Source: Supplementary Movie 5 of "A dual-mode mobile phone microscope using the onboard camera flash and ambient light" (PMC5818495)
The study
The authors built a 3D-printed clip holding a second phone camera lens in front of an iPhone 6s camera. The phone's own flash, diffusely reflected inside the clip, lights the sample for brightfield; ambient light alone gives darkfield. They tried it on resolution targets, cultured cells, cattle sperm and pond water.

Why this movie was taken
It is one of the tests on live aquatic samples. Untreated pond water (Carlton Gardens, Melbourne) was put directly into a glass capillary slide (channel 3 mm wide, 0.3 mm deep). The subject is an unstained zooplankton, species not given, seen in brightfield with the flash at 5x digital magnification; a companion movie shows it at lower magnification. Colours are natural; there is no fluorescent marker. The operator can shift the capillary by hand during filming, so the whole scene may move. Single panel; no clock or scale bar is visible in the frames supplied, and frame interval and exact pixel size are not stated.

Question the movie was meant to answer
What behaviour of the live zooplankton can be observed at this higher digital magnification, and how well can the animal be kept in view?

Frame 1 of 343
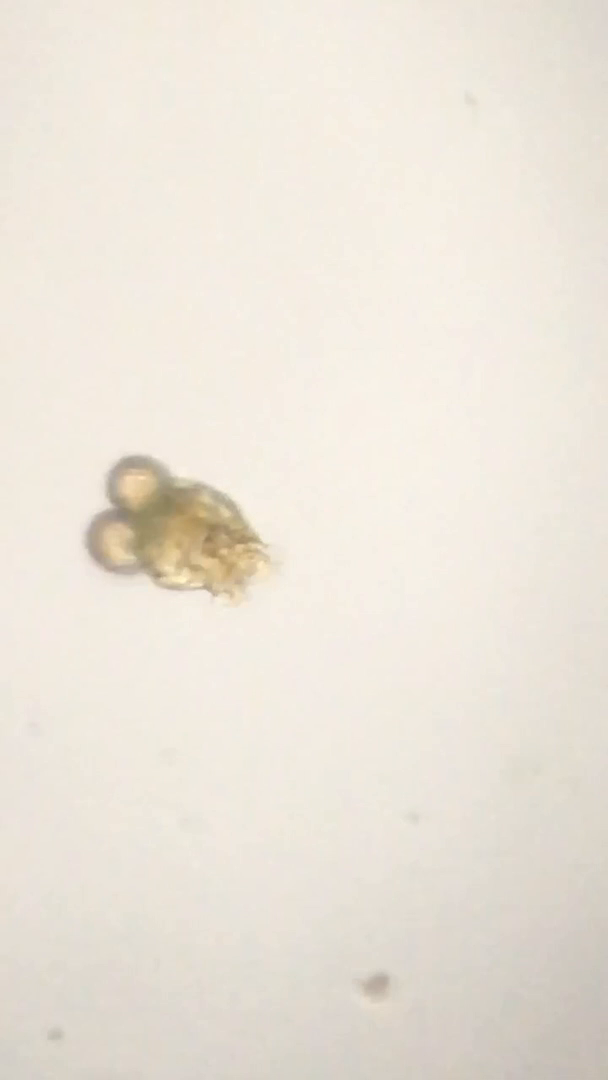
The animal is probably a brachionid-type rotifer, a female carrying two eggs. Its compact oval trunk bears a ragged, frilled anterior end, and two smooth spheres sit side by side against the opposite end. A small copepod with paired egg sacs is the main alternative, but each sphere looks like a single body rather than a cluster, and no long antennae or jointed tail shows.

In rotifers generally, the frill is the corona, whose cilia beat in coordinated waves. The same current propels the animal and brings algae and bacteria to the mouth, where the muscular mastax grinds them. Many brachionids have a stiffened cuticle, the lorica, into which muscles can withdraw the head. Females often reproduce without males and carry their eggs outside until hatching, which adds drag to swimming.

The movie asks how this living animal moves, and whether it can be kept in view while confined to a shallow channel.

Here the head end appears extended rather than withdrawn, and both eggs are still attached. The green-brown tint inside the trunk probably comes from algal food in the gut. One still cannot show ciliary beating or swimming, and later displacement must be judged against nearby particles, because the operator can move the capillary.

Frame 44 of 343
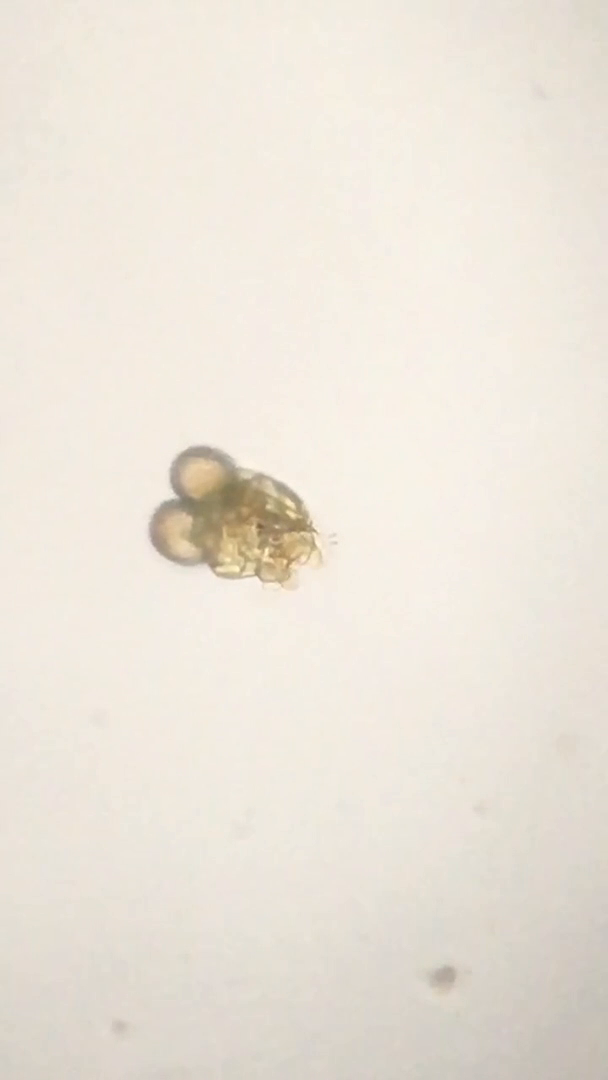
The animal holds its place in the water while its head end keeps working. Trunk and eggs shift by almost the same amount and direction as the debris, so the apparent travel is mostly the capillary being moved rather than swimming. The body axis barely turns and both eggs stay attached.

The frilled end changes shape against this steady trunk: its ragged edge repeatedly rearranges into rounded lobes, and fine bristles project beyond it by the end. If this is a rotifer, muscles are probably adjusting the lobes of the corona, with stiff cirri or sensory bristles at its rim; sharper focus may account for some of the new detail. Individual ciliary beats are not resolved, and no particles visibly stream toward the mouth, so feeding remains unproven.

Many brachionids anchor by a sticky foot, which could explain the stillness, but no foot is visible. The bristles also keep a crustacean with setose limbs possible.

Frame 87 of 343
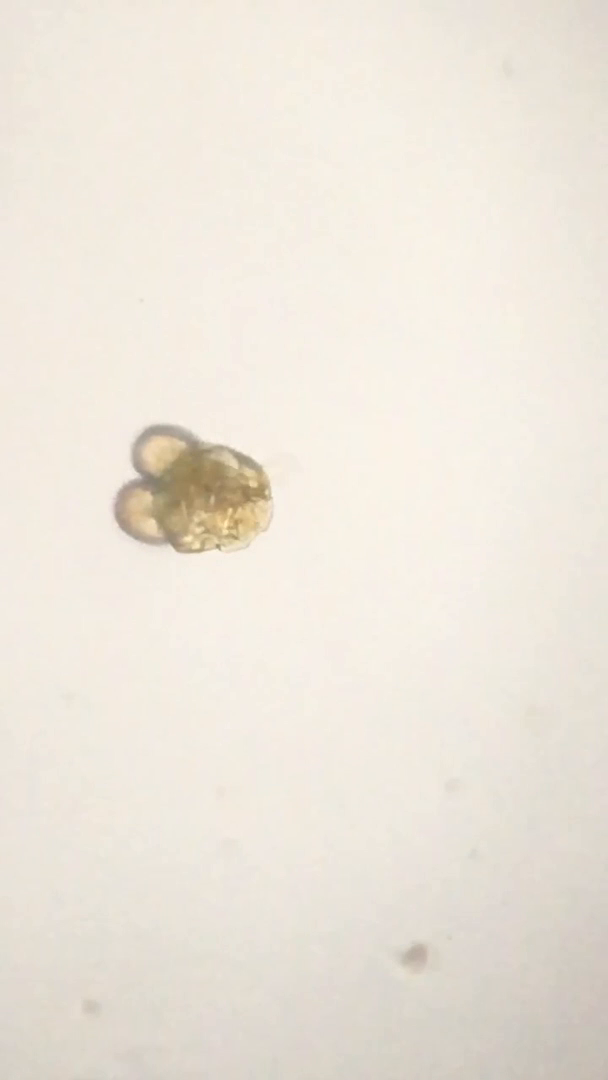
The animal abruptly pulls its head end into the trunk and keeps it there. Lobes and bristles still project at frame 67; they are half drawn in at 68 and gone by 69, leaving a body about a tenth shorter with a smooth, rounded front that remains closed through 87. Lengthwise retractor muscles probably drew the corona inside the lorica, a common protective response in loricate rotifers. This strengthens the rotifer identification over a crustacean, whose jointed limbs would not normally vanish into the body this way. With the corona enclosed, swimming and feeding currents should largely stop; most displacement again matches the debris, and the eggs stay attached.

A tiny speck, probably a small swimmer, crosses toward the animal and passes within about a quarter of a body length of its head at 66–67, one frame before withdrawal, then continues past the trunk at 68. The timing fits a touch or water disturbance, but contact is not seen; spontaneous withdrawal or handling vibration remains possible.

At 86–87 a faint, transparent finger-like process emerges from beneath the trunk and swings toward the closed head. It is probably the foot, flexible in brachionids and usually tucked under the body.

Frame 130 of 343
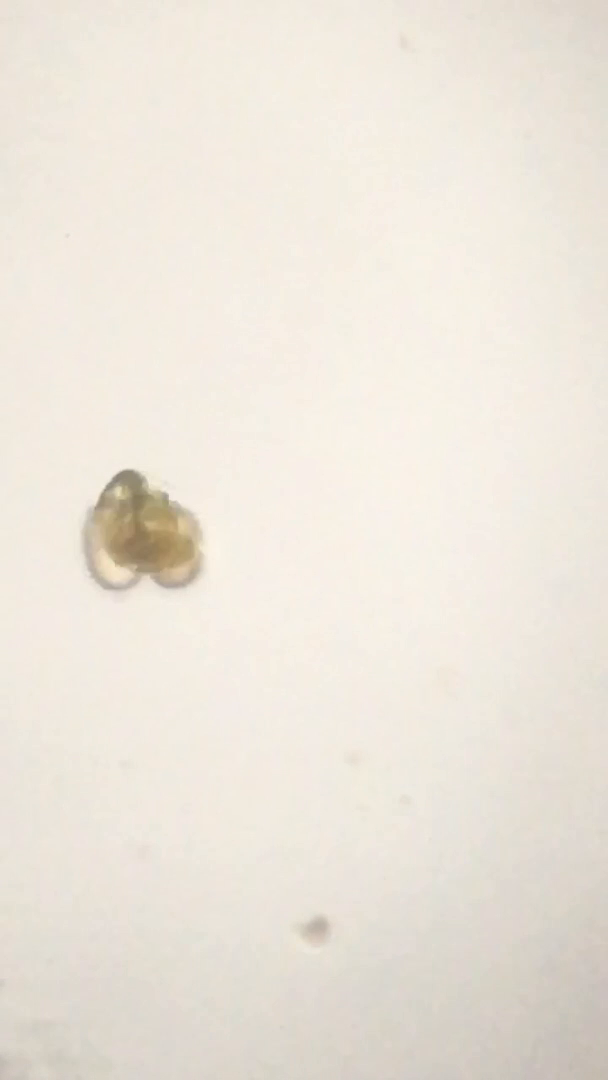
The animal sweeps its foot around while its head is shut, then reopens the head and starts to swim. Between 88 and 93 a transparent, two-walled finger projects past the closed head, swings under the trunk as far as the eggs and back again, and a trace recurs near the head at 97. Its base stays hidden beneath the trunk, so it is more likely the mobile, retractile foot than a passing worm. The body holds its place during these sweeps, so that foot is not what anchors it; resting on the glass or a mucus thread could.

The head stays closed through 105. Bristles re-emerge by 109, the body shortens again at 116–119, and between 120 and 121 the head shoots out, lengthening the animal by about a quarter as it lurches forward. Rotifers generally push the corona out by contracting body-wall muscles, which raises fluid pressure as the retractors relax. This full reversal fits protective withdrawal rather than injury.

From 121 the animal advances and rolls so that the eggs partly overlap. By 129–130 the trunk looks short, with both eggs flanking it, so the body has probably pitched toward or away from the viewer rather than contracted. Renewed ciliary beating probably drives this, though no beat is resolved. Both eggs remain attached.

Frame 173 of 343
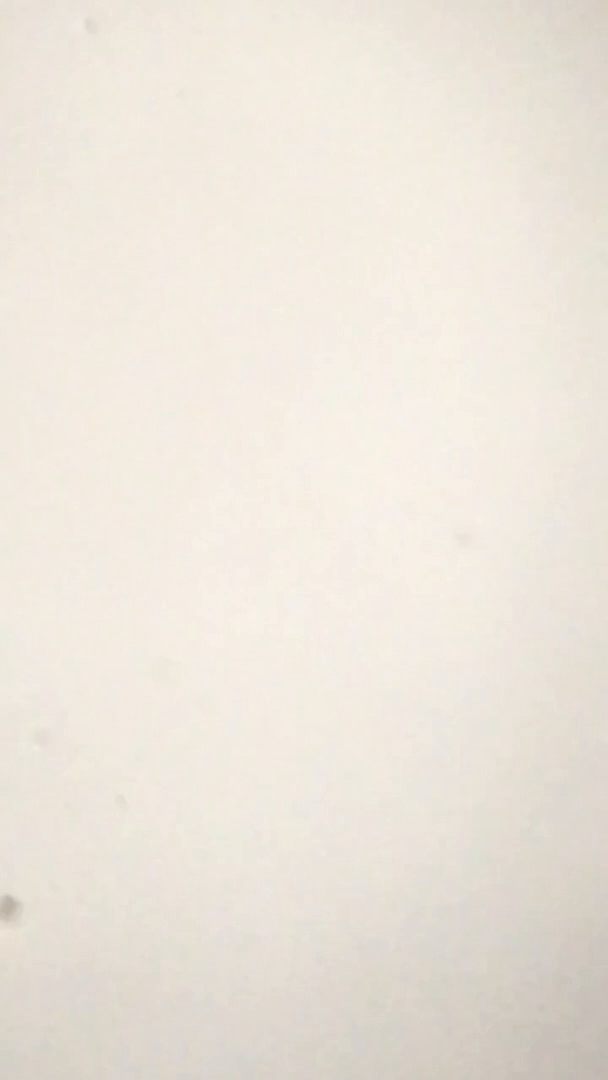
The animal swims through a rapid series of turns, then breaks away head-first. Against nearly still debris, its head points in very different directions at frames 137, 139, 144 and 151 while the body stays in roughly the same small area; nearly end-on views at 138, 151 and 156 show that it also loops through the depth of the water. The corona probably steers by uneven ciliary thrust or by tilting the head. The egg-bearing rear swings even more widely than the body's middle, as in free tight loops; an animal held by a short foot should instead pivot on its rear, though a long mucus thread is not excluded. From about 161 to 169 it travels straight toward the edge of view.

The trunk looks narrow at 137 and broad at 159, fitting a rolling, somewhat flattened lorica, though partial head contraction may contribute. A dark reddish spot near the head at 162 and 166 is probably the eyespot, supporting a rotifer. The eggs prove oval rather than spherical, and stay attached.

By 173 the animal is gone: it swam to the edge, then the debris shifted the same way, so moving the capillary carried it farther out.

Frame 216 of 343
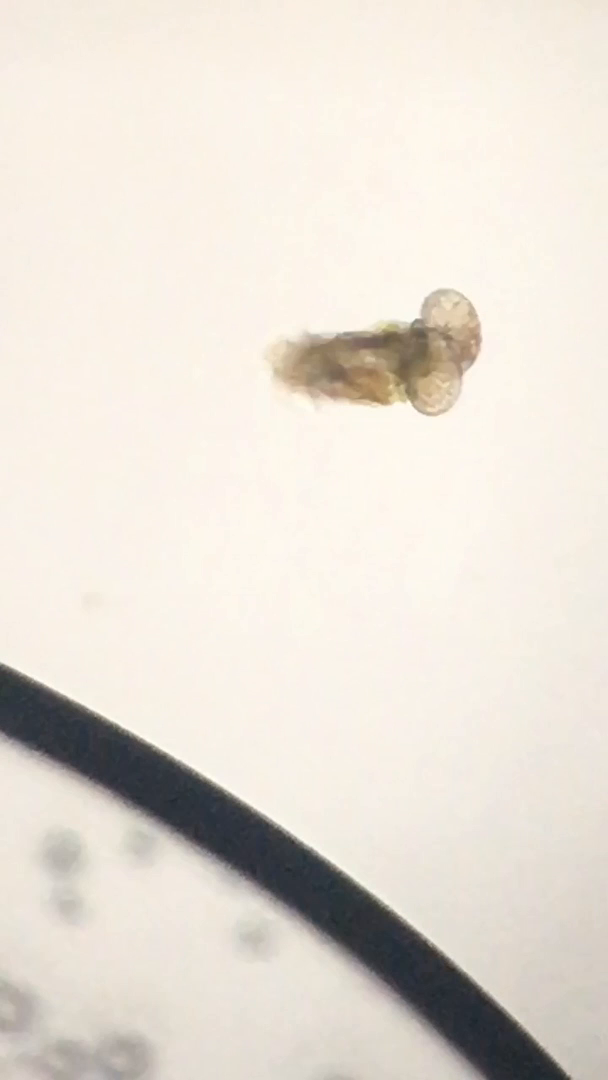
The animal is now swimming freely, pushing head-first through open water while rolling about its long axis. It gains roughly a body length on the debris between frames 187 and 195, so the operator's shifts brought it back into view but do not explain its travel. The frilled corona stays open during this run, and its unresolved cilia are probably driving it. Sustained travel argues against a tether from here on.

The two eggs serve as markers of the roll: one hides the other at 195, they separate by 202, overlap again at 209 and separate once more by 216. The trunk is broad at 209 but narrow at 216, strengthening the case for a flattened lorica. The blurred head at 216 has probably tilted out of focus. Rotifers commonly swim in such helices, which even out small steering imbalances.

The curved dark border is probably an air–water meniscus, with condensed droplets beyond it. The animal travels alongside it and somewhat closer, without touching; nothing shows that it senses the border.

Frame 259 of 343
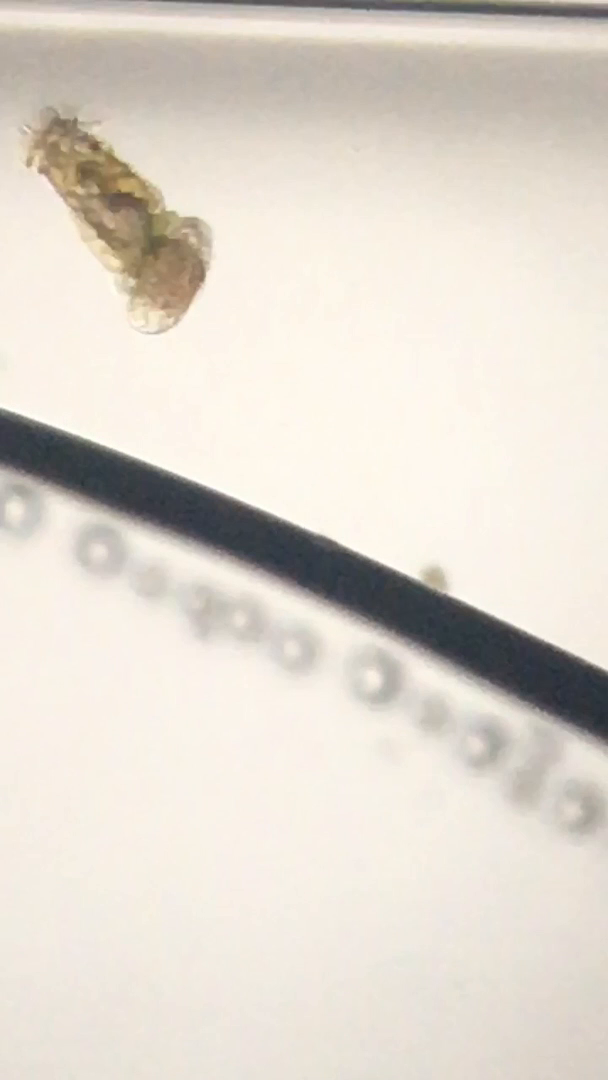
The animal keeps up a long, nearly steady swim, and the corona stays open wherever the head is in view. Measured against the droplets beyond the meniscus, it advances about a body length every seven frames. The operator's opposing shifts largely cancel this on screen, so its small apparent displacement hides substantial travel. Such regular progress fits continuous ciliary thrust better than limb strokes, though the cilia remain unresolved.

Rolling continues: the trunk is broad at 237 and 252, with the eggs side by side, and narrow at 259, with them overlapping. This alternation suggests roughly a quarter turn per seven frames, if no turns are missed. At 237 the trunk shows an angular, vase-like outline, strengthening the case for a lorica. Both eggs stay attached under this load.

By 259 the head, with bristles projecting, points away from the meniscus toward what is probably the channel's side wall. This may be a steering turn or part of the helical wobble; no contact precedes it, so avoidance is unproven.

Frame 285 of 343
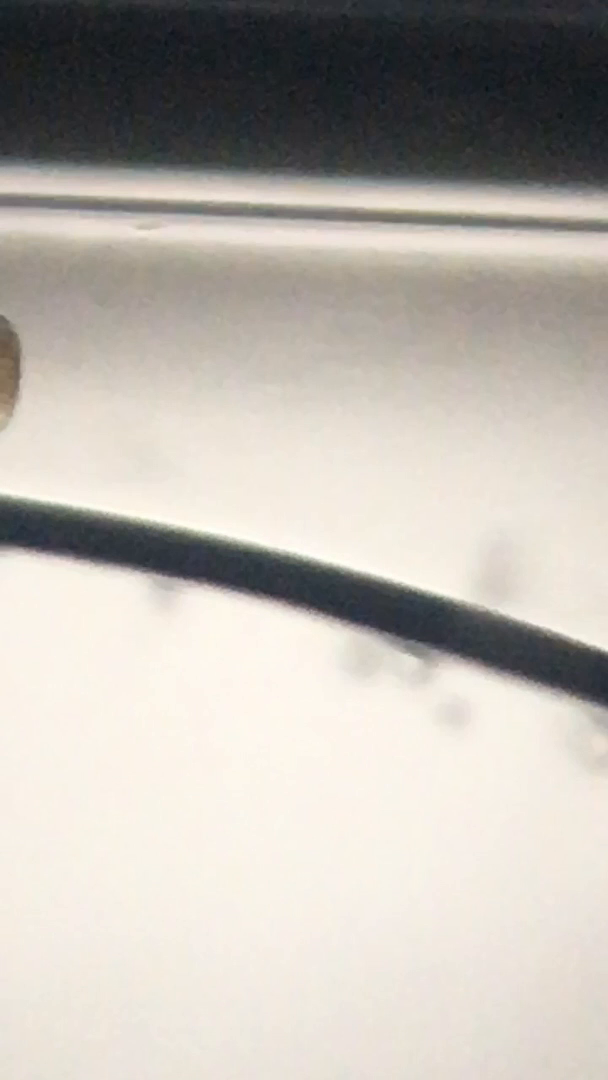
The animal turns from heading toward the probable side wall to swimming alongside it, with little or no slowing. Measured against the droplets, it approaches the wall from 259 to 263, but by 268 its axis lies parallel to the wall, and its spacing from the wall then stays roughly constant. Uneven ciliary thrust from the corona could steer this; water flow near the wall or the swing of a helical path could also contribute. Contact is not seen, but the head is out of view by 268, so a brief touch cannot be excluded.

Body rolling continues at its earlier rhythm. The eggs separate at 263, overlap at 268–270 and separate again by 276, again close to a quarter turn every seven frames, or one full turn in about 30. Rolling that regular fits a steady asymmetry in the ciliary drive rather than separate manoeuvres.

The animal swims out of view by 278 and one egg outline reappears at 285, because the operator shifts the capillary against its travel. By then it has carried on into a narrowing passage between meniscus and wall at a broadly similar pace, which fits sustained ciliary propulsion rather than bursts.

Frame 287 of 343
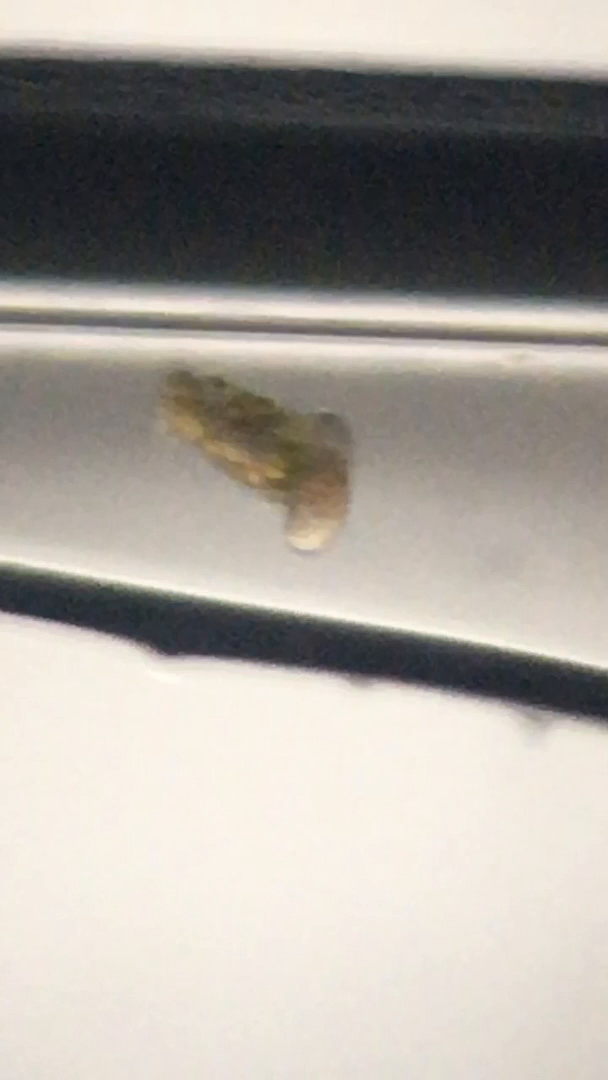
The animal keeps swimming along the probable side wall, but its body is now tilted, with the head angled toward the wall. The capillary's shift brings it fully back into view; measured against fixed marks on the wall and meniscus, it still gains about a fifth of a body length in two frames, close to its earlier pace. At this size water drag stops coasting almost at once, so the corona is probably still beating, although the head looks blunt and its lobes and bristles are not distinct; slow water flow could contribute.

The body points obliquely while travel stays nearly parallel to the wall, unlike the aligned posture at 268. This fits the wobble of a helical path, or the start of another turn. A gap remains between head and wall, so no touch is seen. The trunk is narrow while the egg mass extends across the rear, one egg pale and clear, the other partly hidden; both are still carried.

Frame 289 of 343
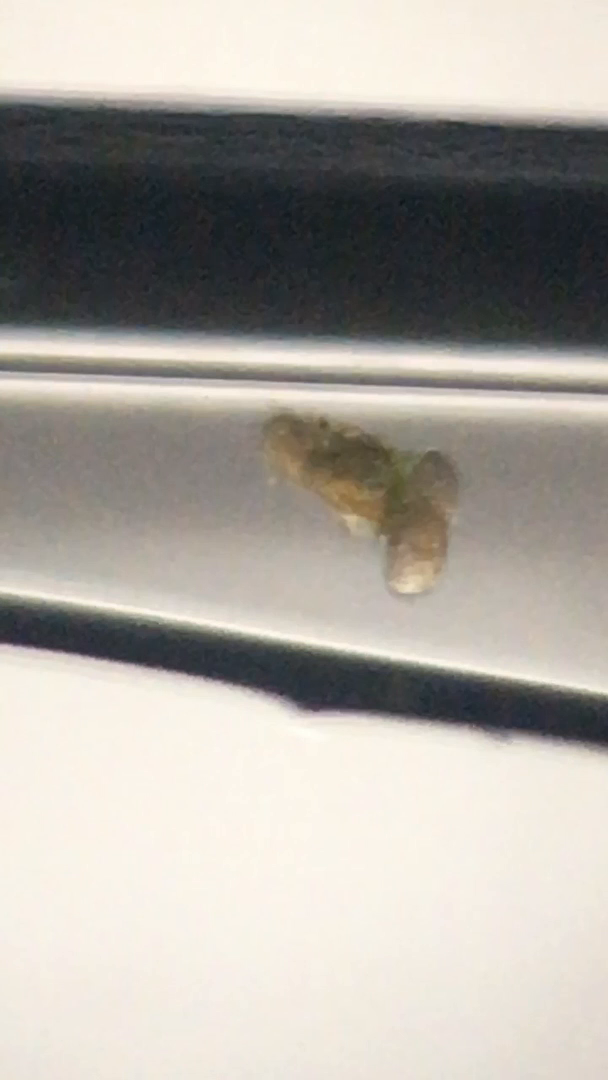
The animal keeps swimming while rolling slightly, with its corona probably still open. Measured against the notch in the meniscus, it gains about another fifth of a body length in two frames, so its pace holds although the capillary's opposite shift carries it backward in view. The trunk stays oblique to the wall and the head end comes marginally closer, without visible contact. This brief interval cannot separate helical wobble from the start of a turn.

The egg that was partly hidden at 287 stands out as a separate oval by 288, with greenish body tissue between the two. A small roll or pitch probably exposed it. Both eggs converge on the animal's rear, fitting the short attachment threads by which brachionids carry eggs, though no thread is resolved.

Faint bristles fringe the head again at 288 and 289, so its blunt look at 287 was more likely viewing angle or focus than withdrawal. A pale point beside the rear trunk may be a lorica corner or spine.

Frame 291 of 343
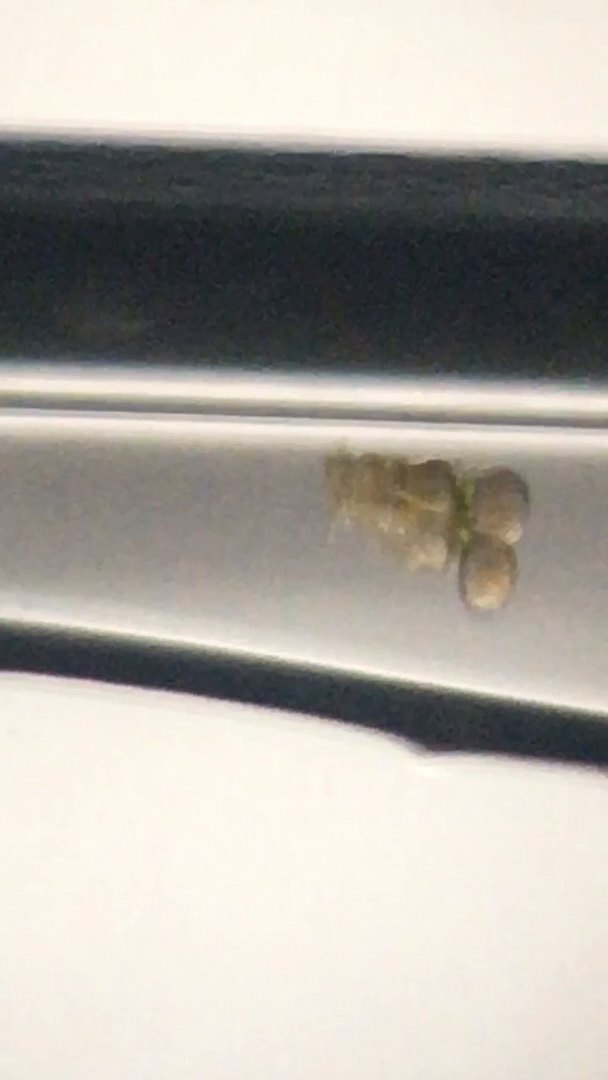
The animal swings its axis back almost parallel to the wall while rolling its broad side into view, and keeps swimming. Measured against the meniscus notch, it gains about a quarter of a body length in two frames, a similar or slightly faster pace. The head keeps its small gap from the wall while the egg-bearing rear swings toward the wall. Roll and realignment together favor helical wobble over a sustained turn toward the wall, although active steering or resistance from nearby water could contribute; no contact is seen.

The trunk widens from a narrow bar into a paler wedge, as expected if light crosses a flattened lorica through its thinner dimension. The pale point noted at 289 merges into a broad rear lobe, so it was more likely a lorica corner than a spine. Fine bristles still fringe the head, so the corona is probably open. Both eggs are now nearly fully exposed behind a narrow green junction, possibly foot tissue or clinging algae.

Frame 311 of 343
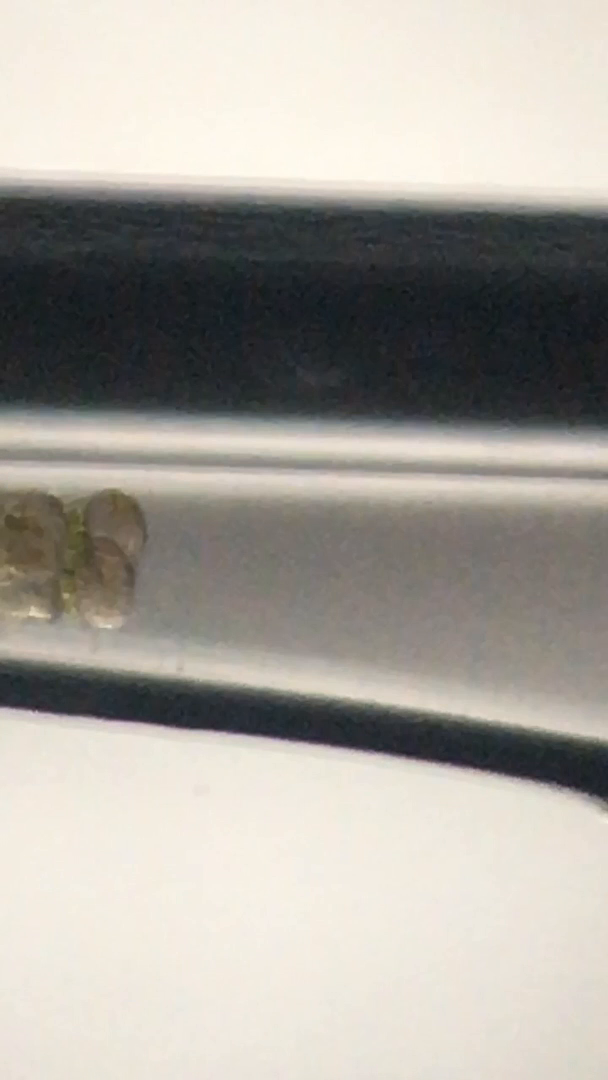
The animal swims on into the narrowing water between wall and meniscus at a nearly constant pace. Measured against the meniscus notch while it stays in view, it gains about an eighth of a body length (eggs included) per frame, or roughly two and a half lengths in 20 frames, slightly slower than in open water before the wall. The operator's opposing shift falls short, and the head has left view by 308. Pace barely changes through the roll, fitting steady thrust from an open corona; bristles fringe the head at 294 and 298.

The broad, vase-shaped trunk at 294 and 298 narrows by 301, while the head drifts from the wall toward the meniscus. By 311 the egg-bearing rear lies near the wall again. This side-to-side swing during rolling further favors helical wobble, though the confining surfaces may also redirect the animal.

The eggs separate at 294, overlap most near 300–302, part by 308 and begin to overlap again at 311, keeping roughly the open-water roll rhythm. They already overlap at 298 while the trunk is still broad, so the egg pair is probably not aligned with the lorica's flat plane, or shifts on flexible threads. Both remain attached, as does the green material between them.

